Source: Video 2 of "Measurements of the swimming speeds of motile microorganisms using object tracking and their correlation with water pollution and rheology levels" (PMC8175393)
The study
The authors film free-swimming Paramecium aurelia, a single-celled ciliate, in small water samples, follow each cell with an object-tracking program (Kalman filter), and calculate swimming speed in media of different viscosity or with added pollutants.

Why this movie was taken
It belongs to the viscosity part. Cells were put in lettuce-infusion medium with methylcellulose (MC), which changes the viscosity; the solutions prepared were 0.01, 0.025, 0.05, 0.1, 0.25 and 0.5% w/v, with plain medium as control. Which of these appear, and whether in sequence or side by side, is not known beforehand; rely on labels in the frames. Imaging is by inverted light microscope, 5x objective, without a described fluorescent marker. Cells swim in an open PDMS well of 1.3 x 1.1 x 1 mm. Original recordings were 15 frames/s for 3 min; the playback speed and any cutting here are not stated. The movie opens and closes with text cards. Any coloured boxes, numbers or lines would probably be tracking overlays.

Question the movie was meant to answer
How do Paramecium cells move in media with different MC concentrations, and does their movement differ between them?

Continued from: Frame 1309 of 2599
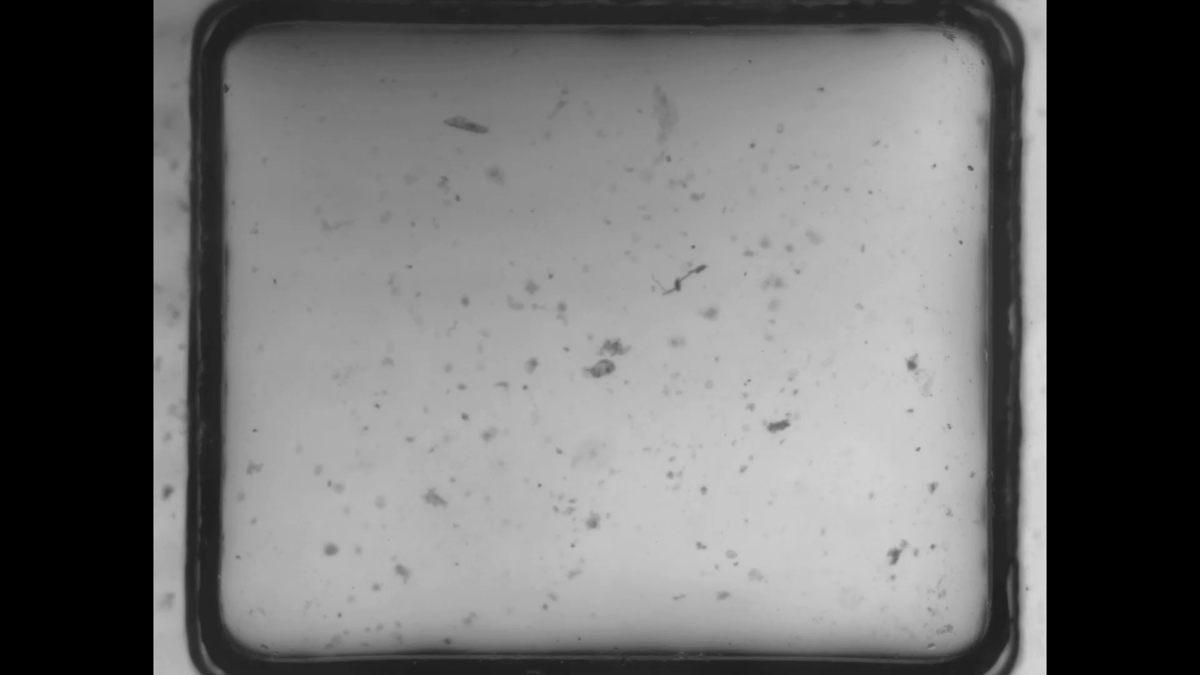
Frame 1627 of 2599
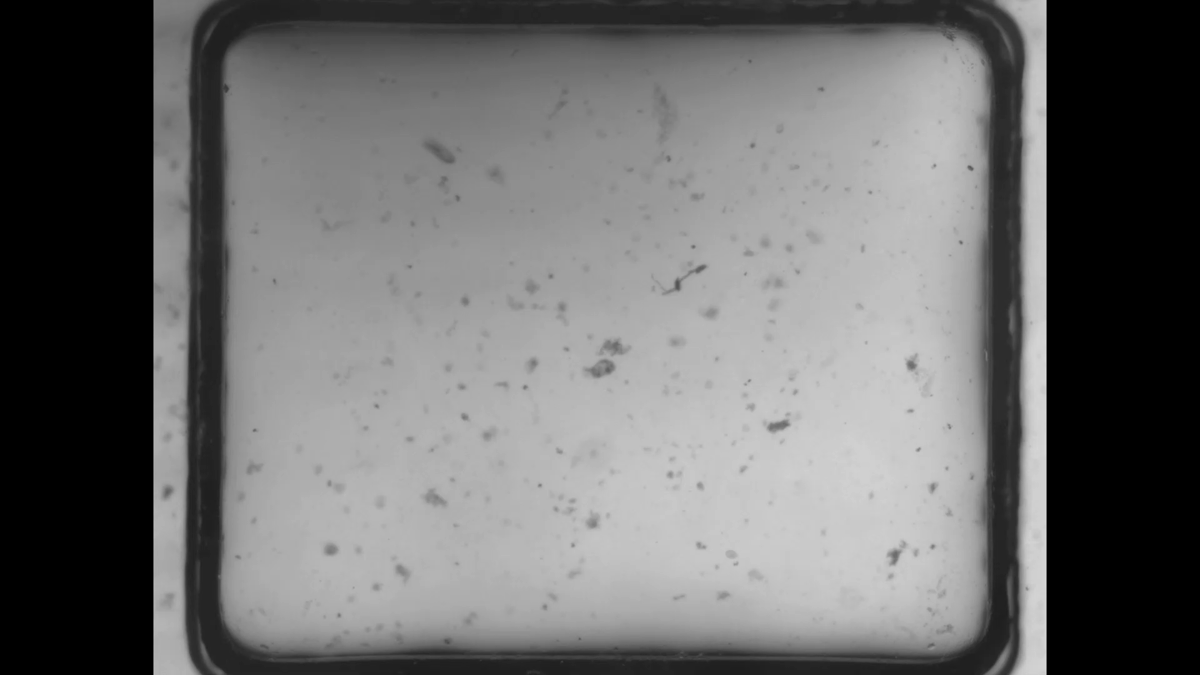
The cell is confirmed as a living Paramecium, now labelled in 0.1% methylcellulose, and it keeps reorienting without travelling far. Its axis tilts one way, shortens, reappears tilted the other way, then swings upright; after that the cell stays nearly end-on, dark and short, for about 125 frames before lengthening again. Its centre ends only about 65 µm away, less than one body length, over a period in which the 0.05% cell could cover more than a lap. The debris stays fixed, so its own cilia are probably turning it.

With more than a third of the interval spent pointing along the depth of the well, some swimming is probably hidden, and the later blur supports a change in depth. Alternatively, unequal beating over the body may make the cell gyrate: small depolarizations can turn a cell without driving it backward (PMC9946239), which would give whirling with little progress. Attachment at one end is less likely, though brief contact is possible.

Greater viscous load could contribute, but it would slow turning as well as forward swimming. One cell cannot separate it from individual behaviour.

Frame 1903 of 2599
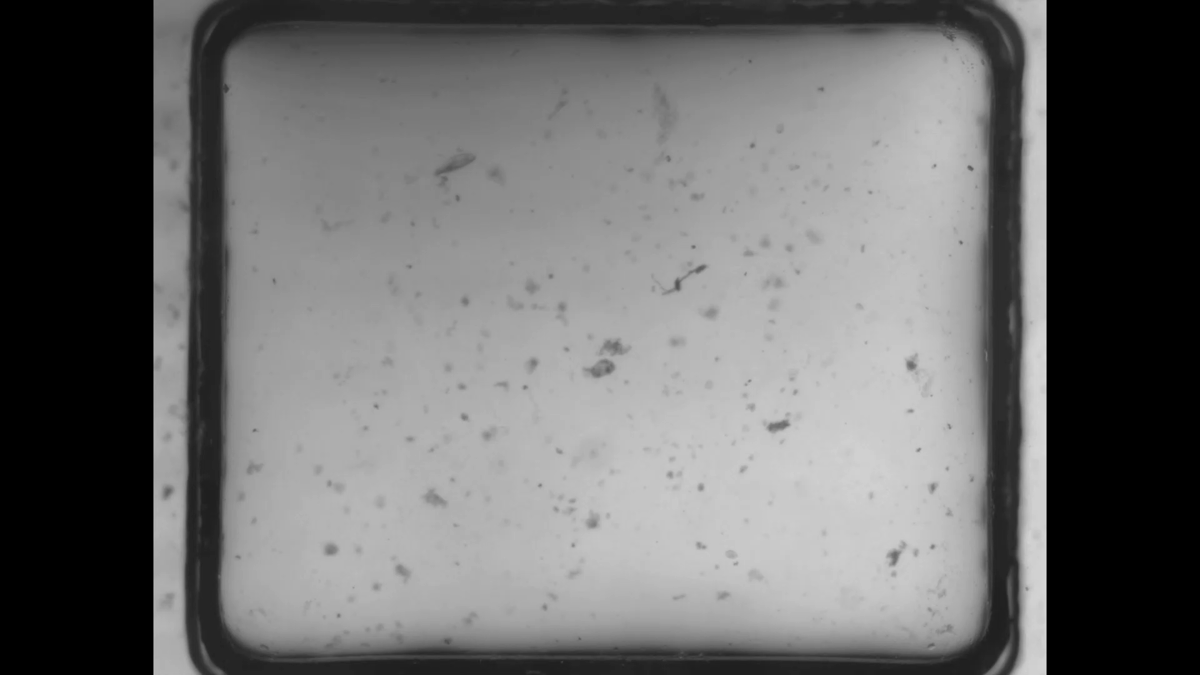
The Paramecium in 0.1% methylcellulose still makes little headway: its cilia carry it out and back rather than away. It first moves about 70 µm obliquely toward the upper wall, at no more than about 1.5 µm per frame, and nearly pauses. It then returns about 60 µm close to the same line and ends only about 35 µm from where it started, as its long axis swings to an opposite tilt, upright, briefly end-on and tilted again.

During most of the return the body keeps nearly its full length and its axis only rocks by some 30°, so it never turns round, in the plane or through depth. One of the two legs must therefore have been swum backward, most simply the return; calcium-driven ciliary reversal followed by pivoting is the likely cause. Front and rear cannot be told apart, so which leg was the reversal is unsettled. At tens of frames, either leg would be a prolonged reversal compared with spontaneous avoiding reactions, which last about 0.16 s (PMC9946239), unless playback is strongly slowed.

The last pivots occur with one end beside a small debris patch, where touching or grazing is possible. Such repeated steering is hard to explain by viscosity alone.

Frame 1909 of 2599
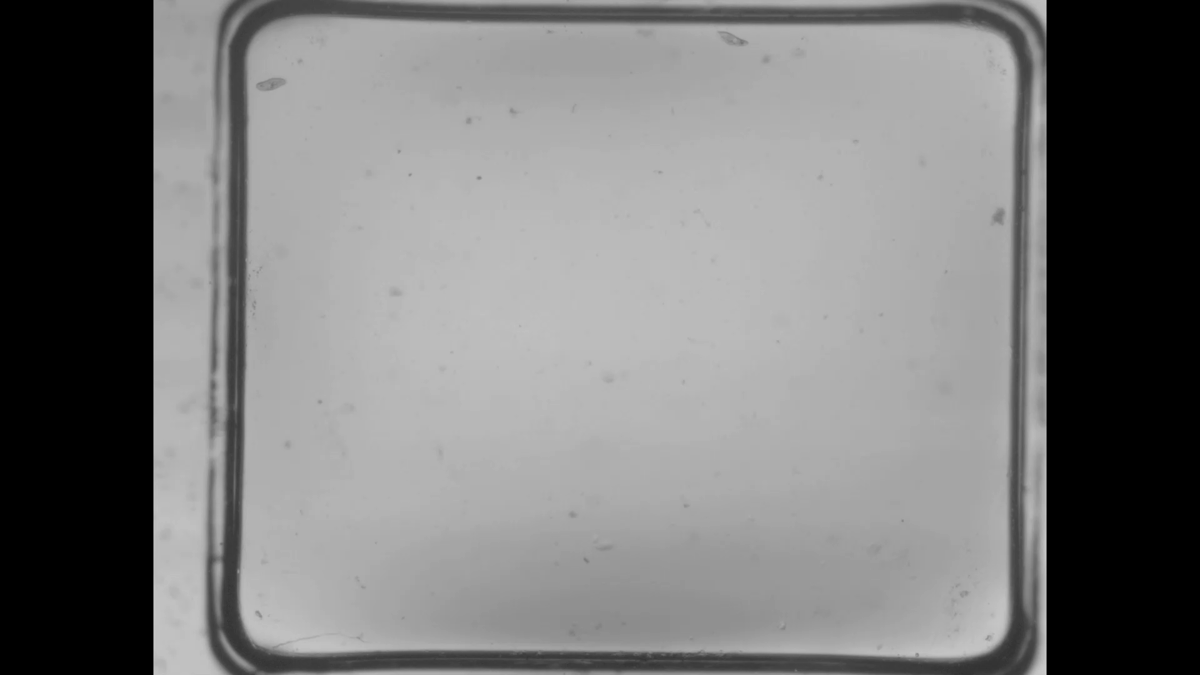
A new sample is in view, probably with two Paramecium sharing the same medium. Well wall and debris change together, so this is another cut; just before it, the 0.1% cell was still pivoting, its axis tipping roughly 10 to 20° over five movie frames with little displacement.

The two candidates are smooth, tapered bodies, one near an upper corner and the other just below the upper wall. Each is about 50 µm long by the well's dimensions, shorter than the 0.1% cell and closer to the circling one. Their even outlines favour cells over lettuce fragments, but only self-propelled movement can confirm it, and a single view shows no ciliary beating or swimming.

The concentration is unlabelled; the rising order so far makes a stronger solution likely. Two cells under one load would help separate individual behaviour from viscosity, and the sparser debris leaves fewer objects to touch or graze on, although both lie close to walls that could deflect them.

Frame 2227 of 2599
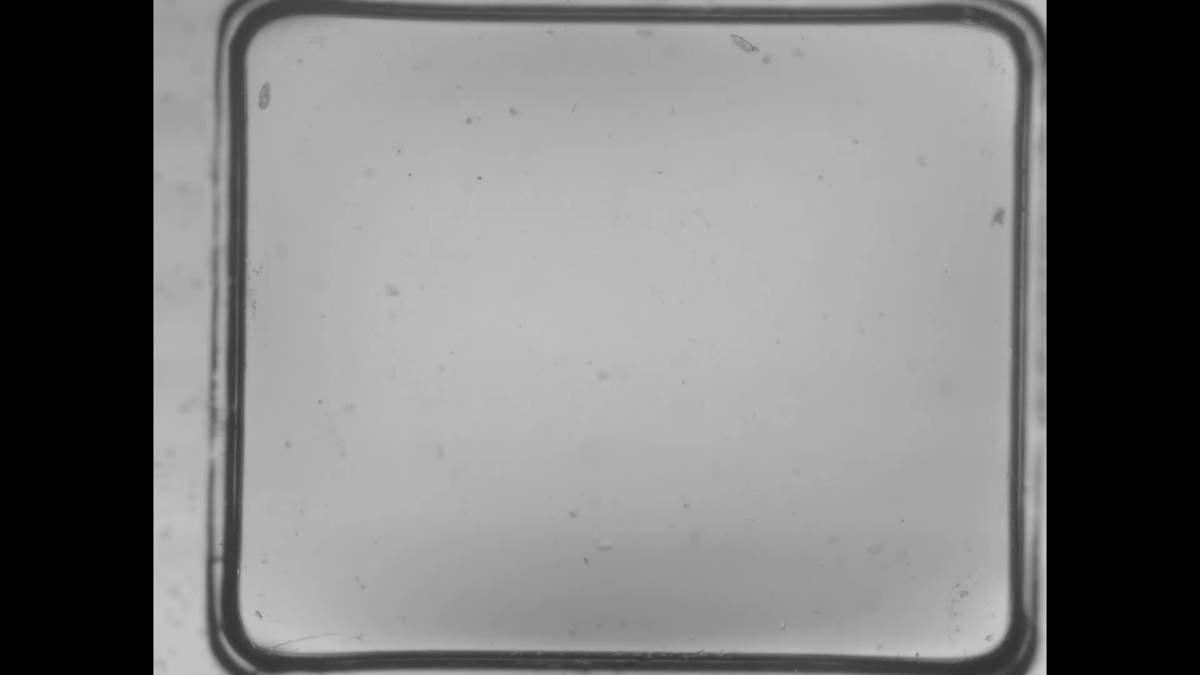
Both candidates are probably living Paramecium creeping against the heaviest load prepared, now labelled 0.5% methylcellulose. The cell near the upper wall advances only about 20 µm, less than half a body length, slowly and along its own long axis. The corner cell turns steadily from the start, at about 0.2° per frame, through roughly 70° until it lies nearly parallel to the side wall, its centre shifting about 25 µm. Several suspended specks drift slightly toward that side wall while others stay fixed; the upper cell moves the opposite way, so weak ciliary thrust explains it better than flow.

Unlike the 0.1% cell, neither shows repeated pivots or retraced travel: translation and turning are both slow, as expected if high drag slows the ciliary dyneins and the body together. At equal playback, the 0.05% cell would have swum about 1 mm in this time. Wall drag, poor condition or travel in depth could contribute, but two similarly slow cells strengthen the viscosity explanation.

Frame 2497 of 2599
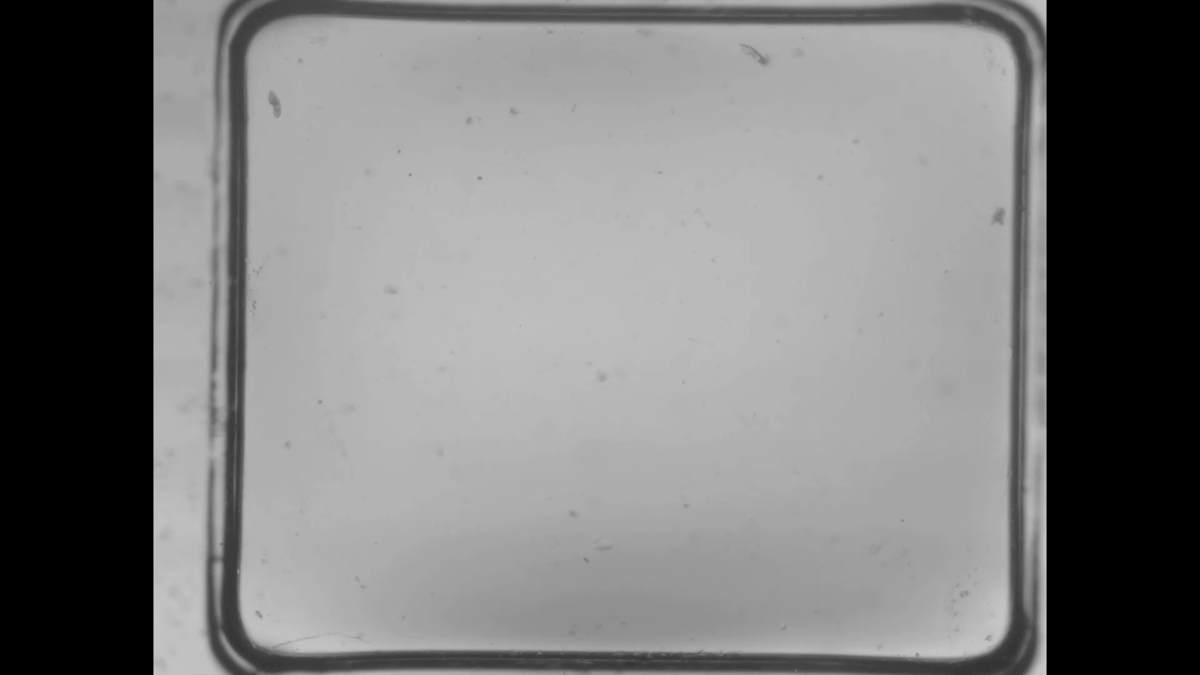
Both Paramecium keep creeping steadily in 0.5% methylcellulose, as expected if their cilia are still working against a heavy load. The corner cell swings its axis by roughly 25° and moves about 20 µm down the well and away from the side wall; the upper cell moves a further 20 µm or so, partly along its axis and away from the top wall. Midway its leading end reaches a small debris patch and comes to overlap it. It keeps creeping at nearly the same pace with no backing or pivot, so the contact, if the two lie at the same depth, is too gentle to evoke a visible avoiding reaction, or the reaction is too slowed to see.

The corner cell's outline changes gradually from a smooth oval to a narrower profile with a deep notch. It is probably rolling slowly, bringing its oral groove into side view, as expected of helical swimming slowed by drag; tilt or bending remains possible.

Because the slowness persists as both cells leave the walls, wall drag becomes a less likely main cause, although they remain close to them. At equal playback, the 0.05% cell travelled tens of times farther. Poor condition or grip on the well floor is not excluded, and without plain medium the comparison lacks a baseline.

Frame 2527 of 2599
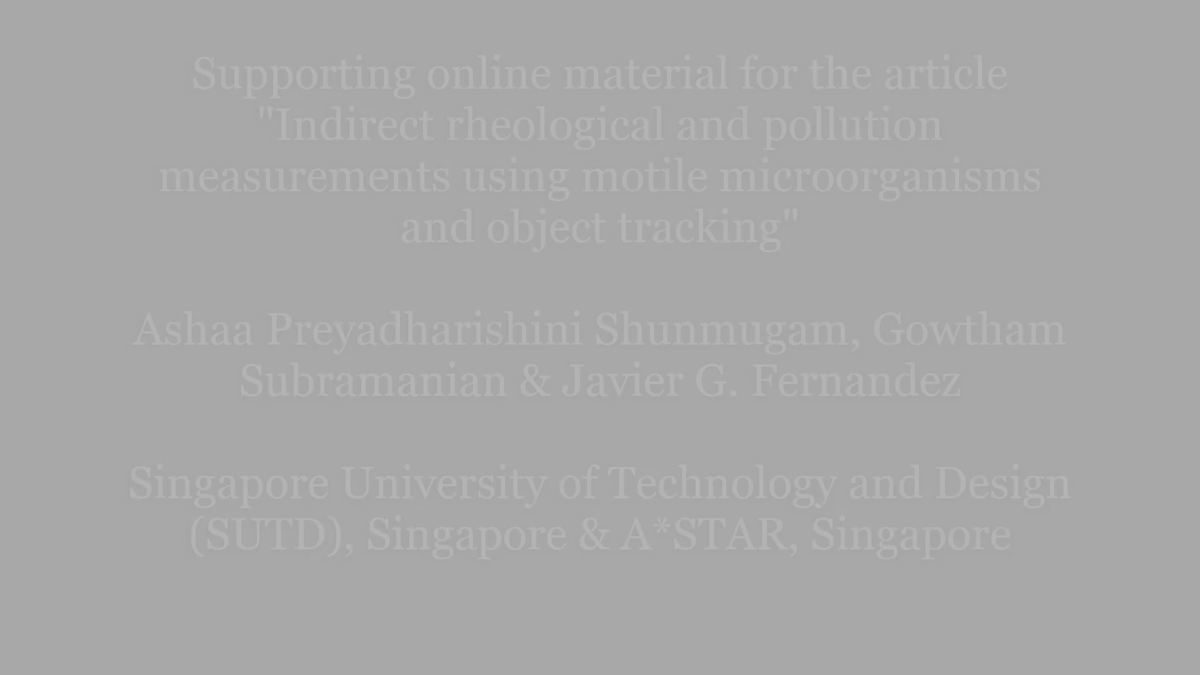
Both Paramecium in 0.5% methylcellulose show no clear travel or turning in their last few frames before the recording gives way to the closing card. At their earlier creeping pace, so short an interval would hide any movement, so this does not show that their cilia stopped.

The movie ends with four labelled loads, 0.01, 0.05, 0.1 and 0.5%, and no plain-medium control. Cells in the two weakest solutions swam freely, whereas both cells in the strongest only crept, which fits thrust and drag balancing at a far lower speed in the thicker medium. The 0.1% cell's poor headway came largely from repeated reorientation; even its straightest run, about 1.5 µm per movie frame, was below the 4 and 6 µm of the steady runs in 0.05 and 0.01%, but hidden depth travel makes this weak evidence of load.

If playback was equal, the roughly fiftyfold drop between 0.05 and 0.5% would need a viscosity rise of a few thousandfold under constant power, but only about fiftyfold under constant thrust. The latter seems more plausible, though the actual viscosities are unknown, and few cells, different individuals and hidden depth movement prevent a firm scaling.

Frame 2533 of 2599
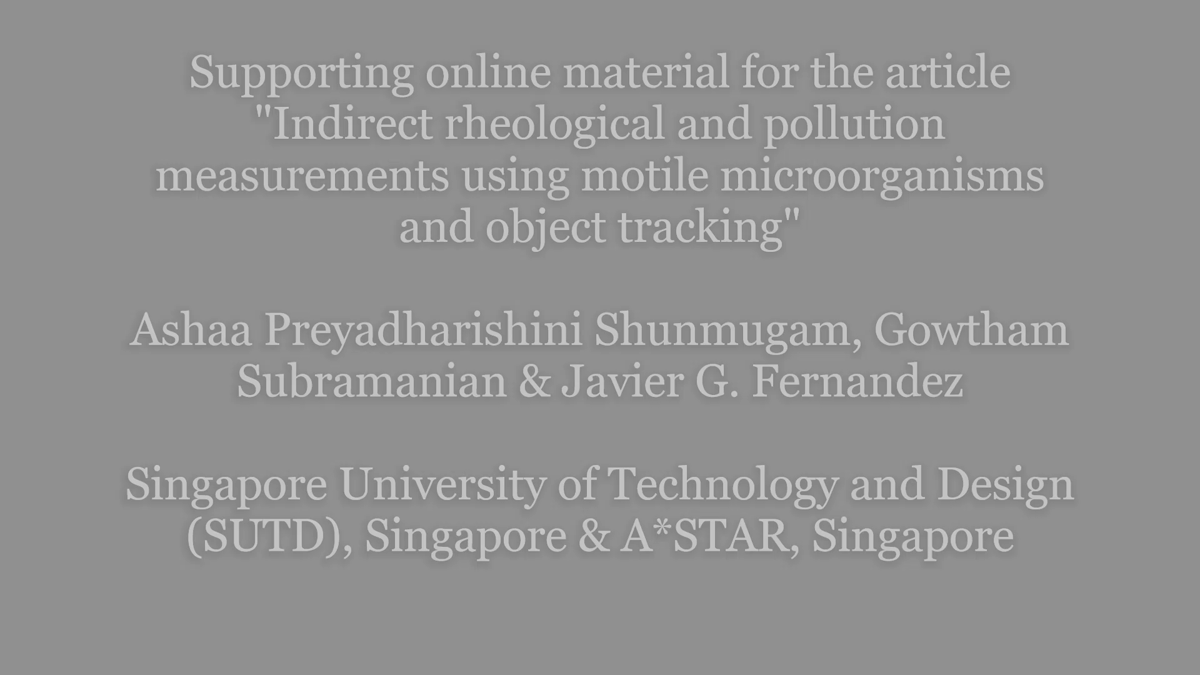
No Paramecium is in view: only the closing card becomes clearer over this interval, so it adds nothing about ciliary beating or the response to methylcellulose.

The card's title names the aim as indirect rheology, with the swimming cell serving as the viscosity probe. That works only as far as speed reports the balance between ciliary thrust and drag. The tumbling beside the wall in 0.01%, the circling in 0.05% and the repeated pivoting in 0.1% show how steering can blur this readout, so path speed averaged over many cells should be a better measure than net displacement.

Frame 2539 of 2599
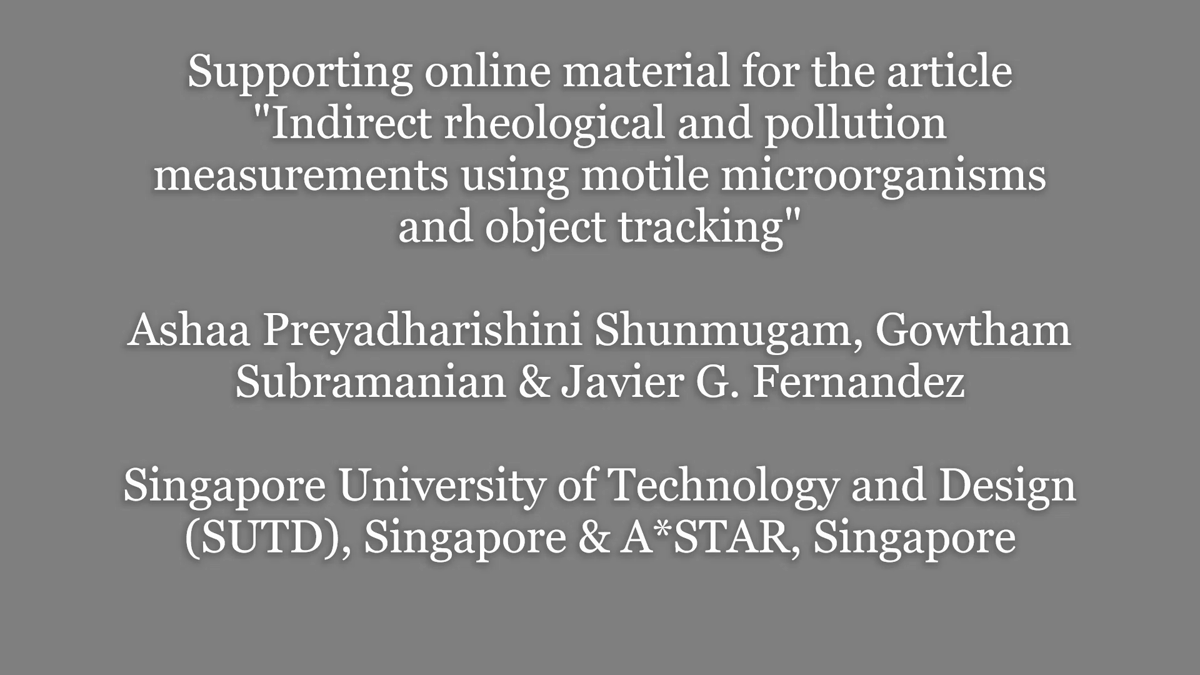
The Paramecium remain out of view: only the closing card is shown, becoming fully legible, so the interval adds nothing about ciliary beating or the cells' response to methylcellulose.

The card's pairing of rheology with pollution points to a limit of the method. A pollutant could slow a cell by poisoning its ciliary motors, draining ATP or disturbing the membrane voltage that sets beat direction, whereas methylcellulose should act mainly by loading the cilia and body mechanically. Speed alone cannot tell these apart. The slow creeping in 0.5% therefore fits high drag best because the medium was deliberately thickened, not because the movement itself identifies the cause. Returning the same cells to plain medium would be a useful test: prompt recovery would favour a mechanical load over lasting damage, and this movie shows no such recovery.

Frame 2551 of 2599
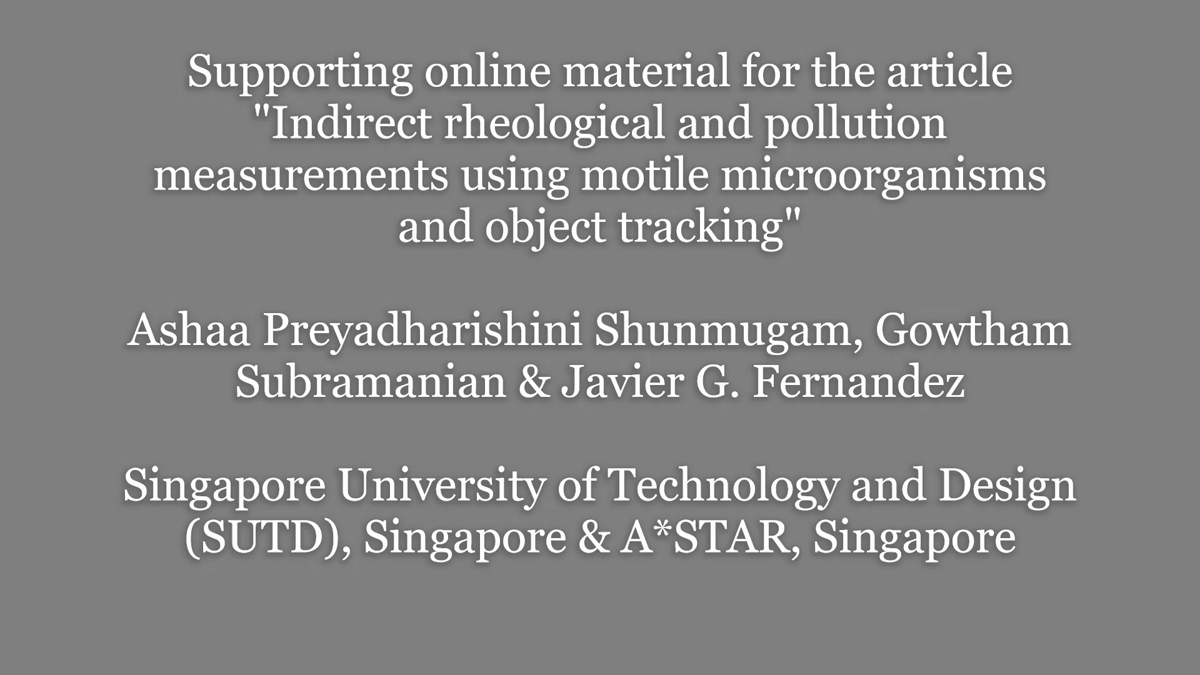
The Paramecium are still out of view and the closing card is unchanged, so this interval adds nothing about ciliary beating, swimming speed or the response to methylcellulose.

One caution applies to the scaling offered earlier: it treated each medium as having a single viscosity. From other work, methylcellulose solutions can thin under shear and become somewhat elastic as their chains overlap, depending on chain length and concentration. The fast-beating cilia shear the fluid next to the cortex much harder than the drifting body shears the fluid around it, so motor and hull may meet different resistance. Swimming speed would then report an effective load, and the constant-thrust reading of the slow creeping in 0.5% should be held loosely until the medium's viscosity and the ciliary beat frequency are measured.

